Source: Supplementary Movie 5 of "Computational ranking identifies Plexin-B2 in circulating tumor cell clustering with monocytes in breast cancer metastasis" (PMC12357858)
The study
The authors ask whether the transmembrane protein Plexin-B2 (PLXNB2) affects how breast tumour cells associate with each other and with blood cells, and whether this matters for metastasis. They lower or remove PLXNB2 and compare the cells with controls.

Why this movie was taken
It is one condition of a tumour cell clustering assay. Human MDA-MB-231 triple-negative breast cancer cells were transfected with a single siRNA against PLXNB2 (siPB2-10); separate movies show control siRNA and an siRNA pool. In the standard assay, 20,000 cells are dispersed to single cells, plated in a PolyHema-coated flat-bottom well of a 96-well plate, and filmed in an IncuCyte live-cell imager. Single panel, green fluorescence marks the tumour cells; the label is probably the Luc2-eGFP reporter used elsewhere in the study, but this is not stated for this movie. Field 1.70 x 1.27 mm, scale bar 300 µm. No clock is printed and the frame interval is not given; assays were followed for hours.

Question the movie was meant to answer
How do cells with reduced PLXNB2 arrange themselves over time in suspension, and how large are any groups?

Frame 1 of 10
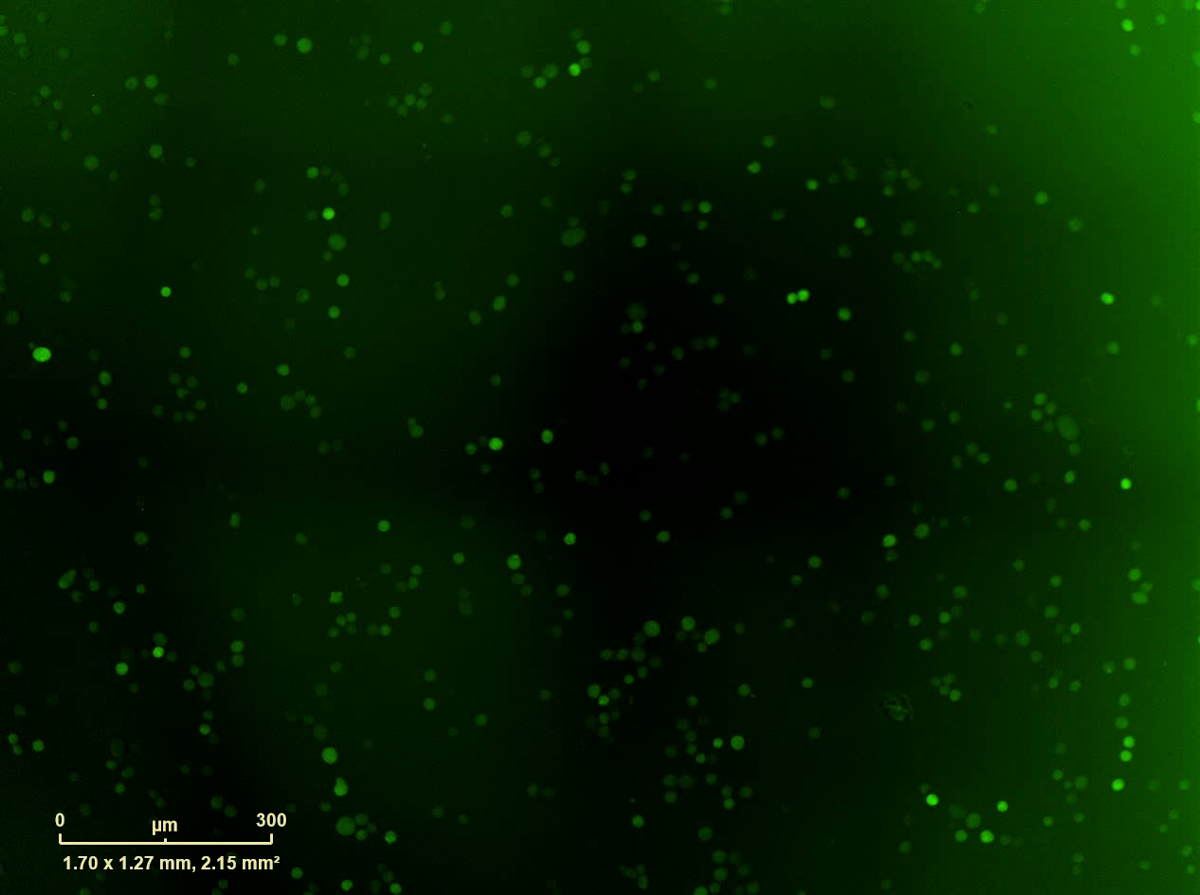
These MDA-MB-231 tumour cells have just been deprived of a surface to hold: PolyHema blocks matrix attachment, so the lasting bonds open to them are mostly with one another. The line has little or no E-cadherin, yet in other studies it clusters in suspension through molecules such as ICAM-1, CD44 and the hyaluronan that CD44 binds [PMC8358026, PMC12881594]. Cells must first meet by settling, drifting or active movement, then adhere, and finally tighten contacts through actomyosin. Plexin-B2, a semaphorin receptor, tunes actomyosin contractility and adhesion in stem cells [PMC8517024], so it could act at the adhesion or compaction step. The siRNA lowers its level, though the frame cannot show by how much, and a single siRNA may have off-target effects.

At this point the population is dispersed but not perfectly single. Just over half of the roughly 460 cells in view stand alone, round and about 15–20 µm across, as expected of detached cells without spreading. The rest lie close to a neighbour, in pairs or short loose chains of up to about seven, somewhat more often than random scatter would give. Their members keep individual outlines, so they may be incomplete dissociation, uneven settling or first contacts; a touching pair could also be recent daughters. Occasional much larger cells are probably polyploid, or unresolved doublets. Brightness varies between cells, probably reflecting reporter expression and focus; uneven background may hide dim cells. This is the baseline against which any clustering will be judged.

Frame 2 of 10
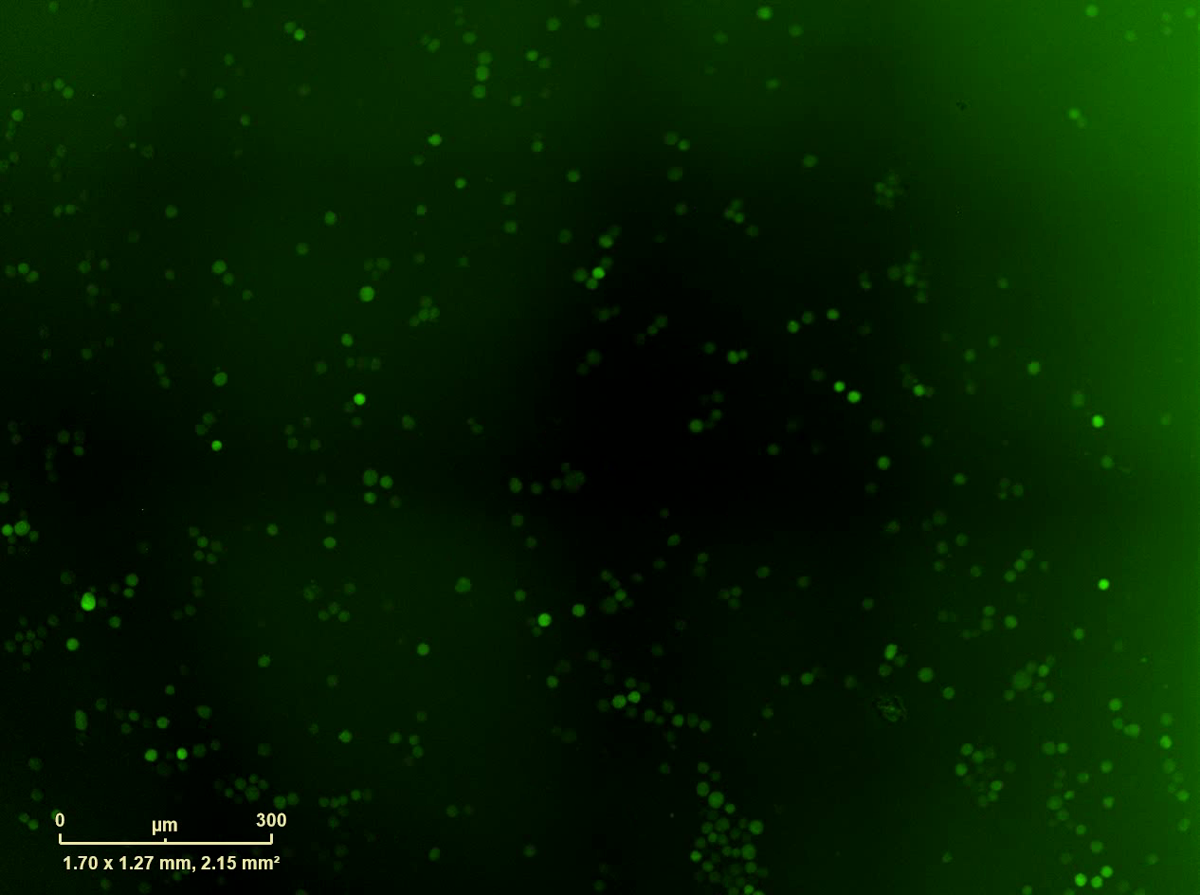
The cells are being carried together faster than they are bonding. Recognisable individuals, including elongated cells and bright neighbours, have shifted roughly 145–360 µm in broadly the same direction, some parts of the well moving about twice as far as others, while debris in the well shifted only about 10 µm. This points to settled, unattached cells being rolled or swept by flow in the medium, possibly from plate handling or convection, rather than crawling: they stay round, and migration would scatter their directions.

Transport has raised local density. A loose raft of some two dozen cells now lies at the field edge toward which the cells drifted, with smaller groups of about five to ten elsewhere, though more than four in ten cells remain single. Within these groups the cells keep round outlines and often visible gaps, so they are crowded, with no sign of compaction. One bright pair that touched earlier travelled together but now shows a gap, so that contact was probably weak or incidental. Reduced PLXNB2 evidently does not prevent encounters; whether they mature into adhesion is still open, and only the control movie can show if this is slower than normal.

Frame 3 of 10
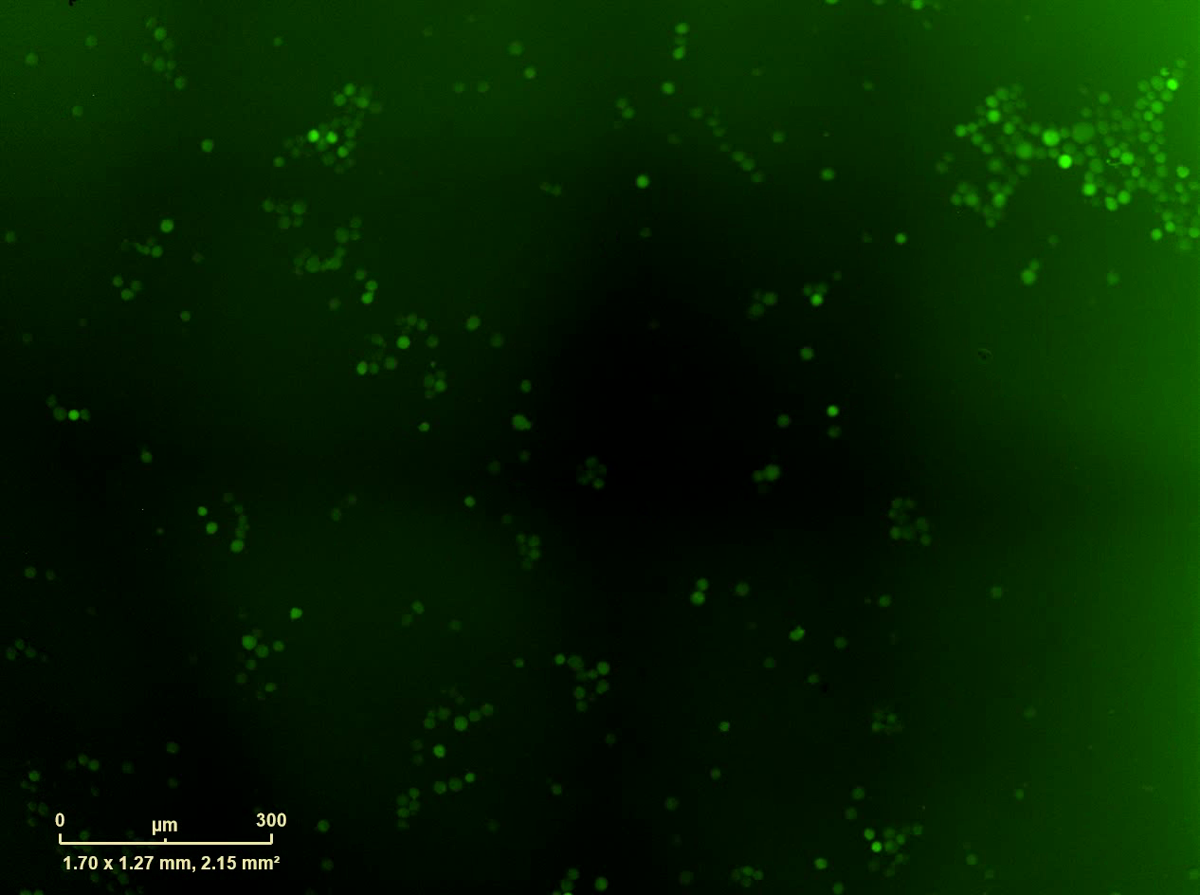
The cells are now gathering into larger groups, and their open, branching shape suggests they stick where they touch without yet pulling together. The view itself has moved: a piece of debris of unchanged shape sits about 355 µm from where it was, so part of this field was not seen before. The raft of roughly a hundred cells, which continues past the field edge, lies almost wholly in that newly viewed strip. It may have been assembling there already, so its appearance does not date its formation or show that it was carried in. The earlier raft's place is now outside the view, so nothing here shows that it broke up or moved.

In the part of the well seen both times, fewer cells remain single, about a third overall, and many sit in chains, arcs and clumps of about five to twenty. Chains and bays fit weak adhesion after chance collisions, but crowding by flow alone could look similar. Even in the large raft most cells stay round with separate outlines, so strong actomyosin compaction is not evident. Cells with lowered PLXNB2 can therefore assemble into large loose groups; how firmly they hold is unresolved.

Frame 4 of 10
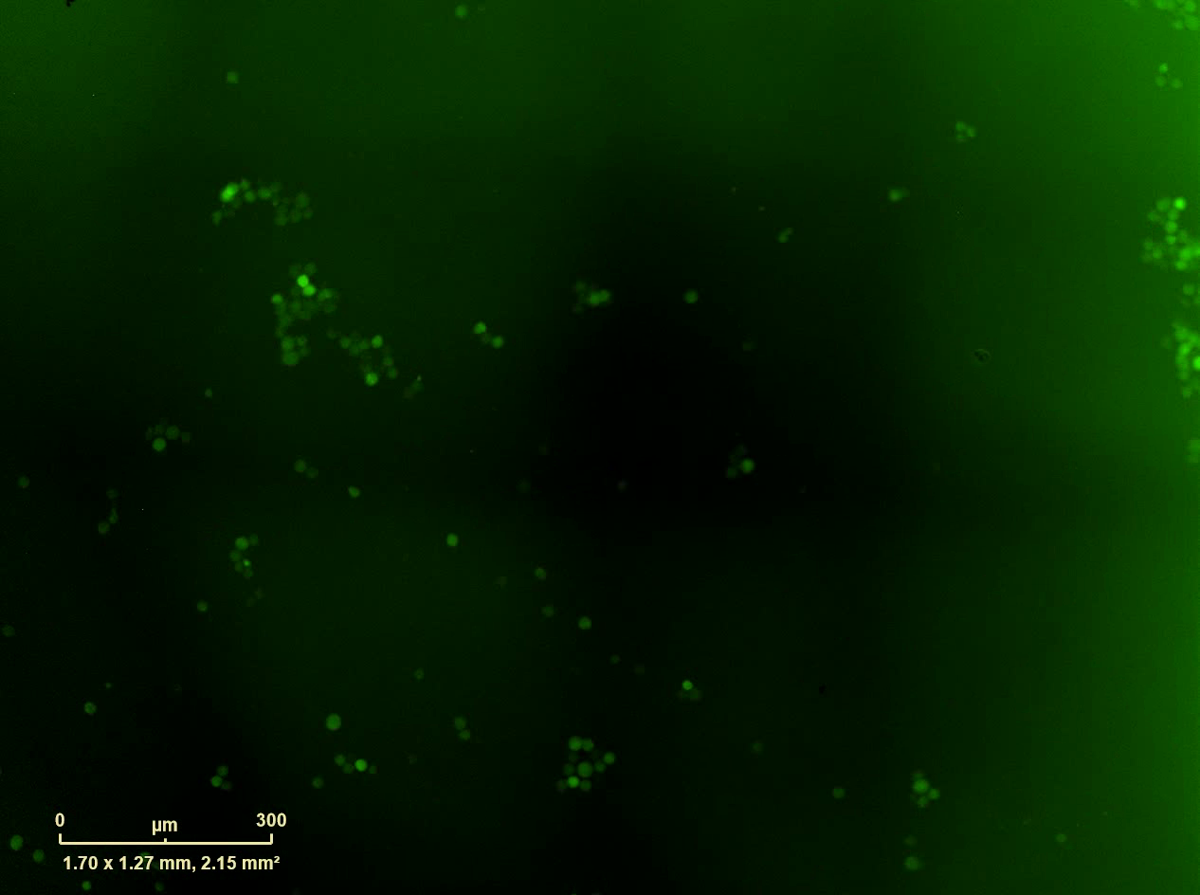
The cells are consolidating into fewer, somewhat tighter groups while flow keeps moving them, mostly by 120–170 µm in the direction seen at the start, past debris that stays put. Singles are scarcer, and three neighbouring groups of roughly 15–25 cells now hold many of the cells on one side of the field. One contains a bright adjacent pair resembling that in an earlier clump about 200 µm away; if it is the same, those cells travelled together, which favours real adhesion over chance crowding. The match is not certain, because a neighbouring arc-shaped group also holds a very bright cell or overlapping pair.

The large raft is gone from its former place, and three dense clumps cut by the nearby field edges, one of them at the corner, may be its remnants. The drop in visible cells, to fewer than half, therefore probably reflects export from view, along with some merging, overlap or defocus; it is not evidence of death.

In the edge clumps, outlines overlap more and gaps are fewer, which could mean early actomyosin tightening, but stacking or blur would look similar. Other groups remain open, with round members. Cells with lowered PLXNB2 thus still associate, without clear full compaction.

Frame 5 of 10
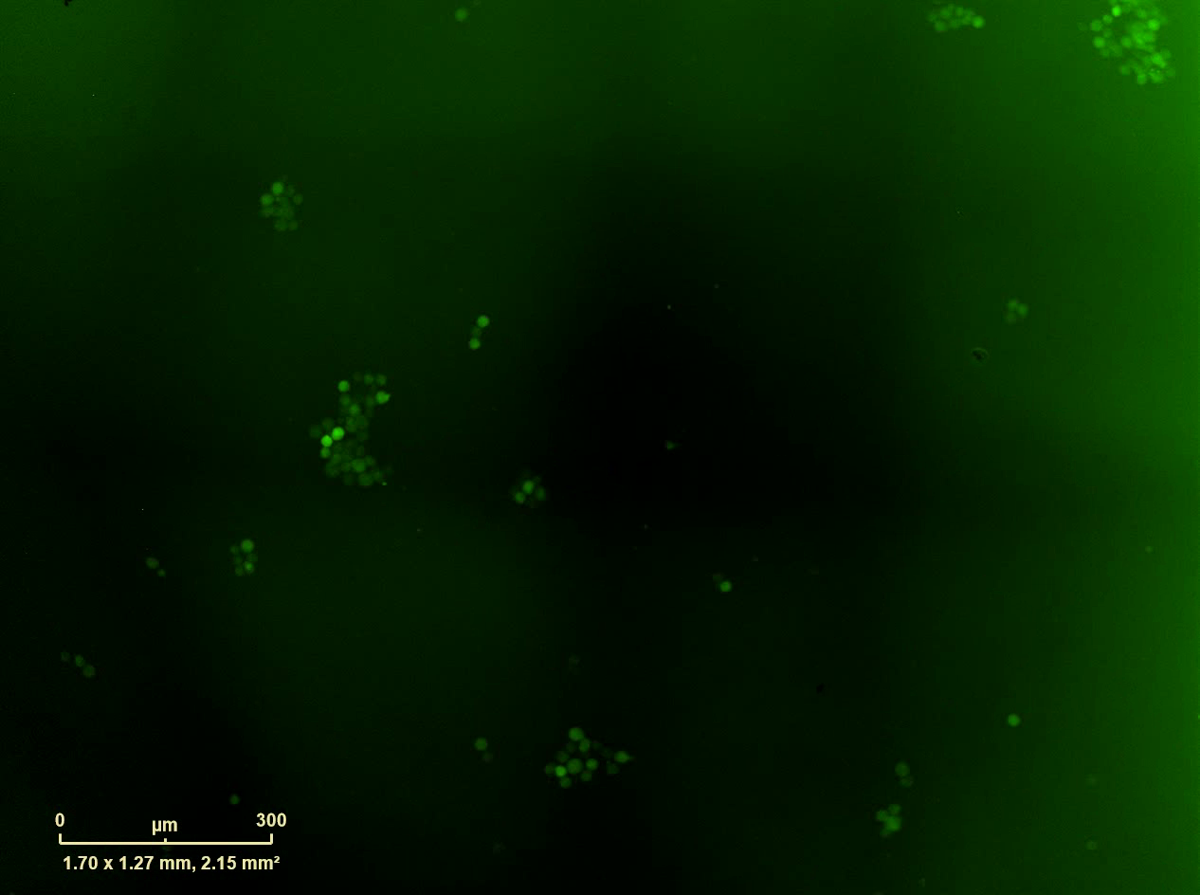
These cells are now building clusters by joining whole groups as well as adding singles, and some contacts hold while a group is displaced. Two of the three neighbouring groups have probably merged into one C-shaped cluster of roughly 35–40 cells, about 160 µm long: it carries the same very bright adjacent pair, and its total fluorescence matches the sum of its presumed parts within a few per cent. The pair's group moved about 220 µm to do this without scattering, which favours real adhesion over crowding by flow. A loose clump in the lower middle kept its core in place and gained several cells along one side.

The general drift has largely stopped. Several small groups stay within about 15 µm of their earlier position, including a trio, one dim cell between two bright ones, that has turned in place while keeping its order and spacing. Flow is probably weaker now, or the groups have settled; these stationary groups say little about bond strength.

Compaction still lags. The merged cluster keeps a deep bay and its cells stay round, suggesting low tension pulling it together or too little time since contact. A few smaller clumps look closer packed, perhaps by rearrangement. Singles are now rare, through capture, export or both. The dense right-edge clumps have gone; a larger clump in the upper corner lies where one was already entering the view, but I cannot match its cells reliably.

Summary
Without a surface to attach to, these MDA-MB-231 cells can lastingly hold only each other, so clustering depends on encounter, adhesion and then contraction. No clock is shown. In frame 1 just over half of the siPB2-10 cells are single and round, the rest in pairs and short chains. By frame 2 they have drifted 145–360 µm, probably swept by flow, and crowd into loose groups, the largest about two dozen cells. The viewed field then jumps by about 355 µm, so the branching raft of roughly a hundred cells in frame 3 lies mostly in an area not seen before; chains and clumps of about 5–20 lie elsewhere. In frame 4 singles are scarcer and the raft has left its place. By frame 5 two groups have probably merged into a C-shaped cluster of 35–40 cells, a dense clump lies at the upper corner, and the general drift has nearly stopped. Most cells stay round and compaction is limited. Visible cell number falls sharply, probably mainly by export from view and overlap. The later frames, not described in the notes, show a few remaining clusters rounding up slowly; frame 10 repeats frame 9.

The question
The movie answers this for one field. Cells with lowered PLXNB2 go from mostly singles (frame 1) to loose chains and rafts (frames 2–3), then fewer, somewhat tighter groups (frames 4–5). Many late groups hold about 3–20 cells; the merged cluster holds 35–40 and is about 160 µm long. The frame 3 raft was larger but loose, cut by the edge and may owe much to flow. By frame 9 the two largest clusters in view are about 140–145 µm across. In the control siRNA movie the cells form open sheets of hundreds of cells, one more than 600 µm across in frame 5, and in the siRNA-pool movie the largest cluster is about 330 µm. That fits weaker clustering with less PLXNB2, but it is one field per condition, the control field began with about 1.4 times more cells, and clusters leave the view. Loose packing is not specific to the knockdown: control cells also stay round in open sheets, and this line forms loose spheroids in other work [PMC13116449]. Measured knockdown and replicate whole-well counts are still needed.

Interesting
First, an open arc of about 17 cells, roughly 140 µm long (frame 4), is replaced at nearly the same place by a rounded group about 60–75 µm across (frame 5). Simple folding is doubtful: total fluorescence falls by nearly half and the arc's brightest member is missing, so cells probably left, or this is another group. Confidence in rounding is low. Denser time-lapse with blebbistatin or a ROCK inhibitor would test it.

Second, most small groups barely move between frames 4 and 5, after widespread drift earlier, while the group that joined the C-shaped cluster travelled about 220 µm. Flow may have weakened and become local, or some groups may grip gaps in the PolyHema. Position is clear; cause is a guess. Tracer beads, gentle rocking and integrin-blocking antibodies would separate these.

Third, clusters seem to grow by whole-group merging as well as capture of singles, so seeding density and flow could set final size as much as adhesion strength. Confidence is moderate: one bright pair and a matching total fluorescence support the merger. Mixing differently labelled preformed clusters, at several densities and with whole-well imaging, would test it.

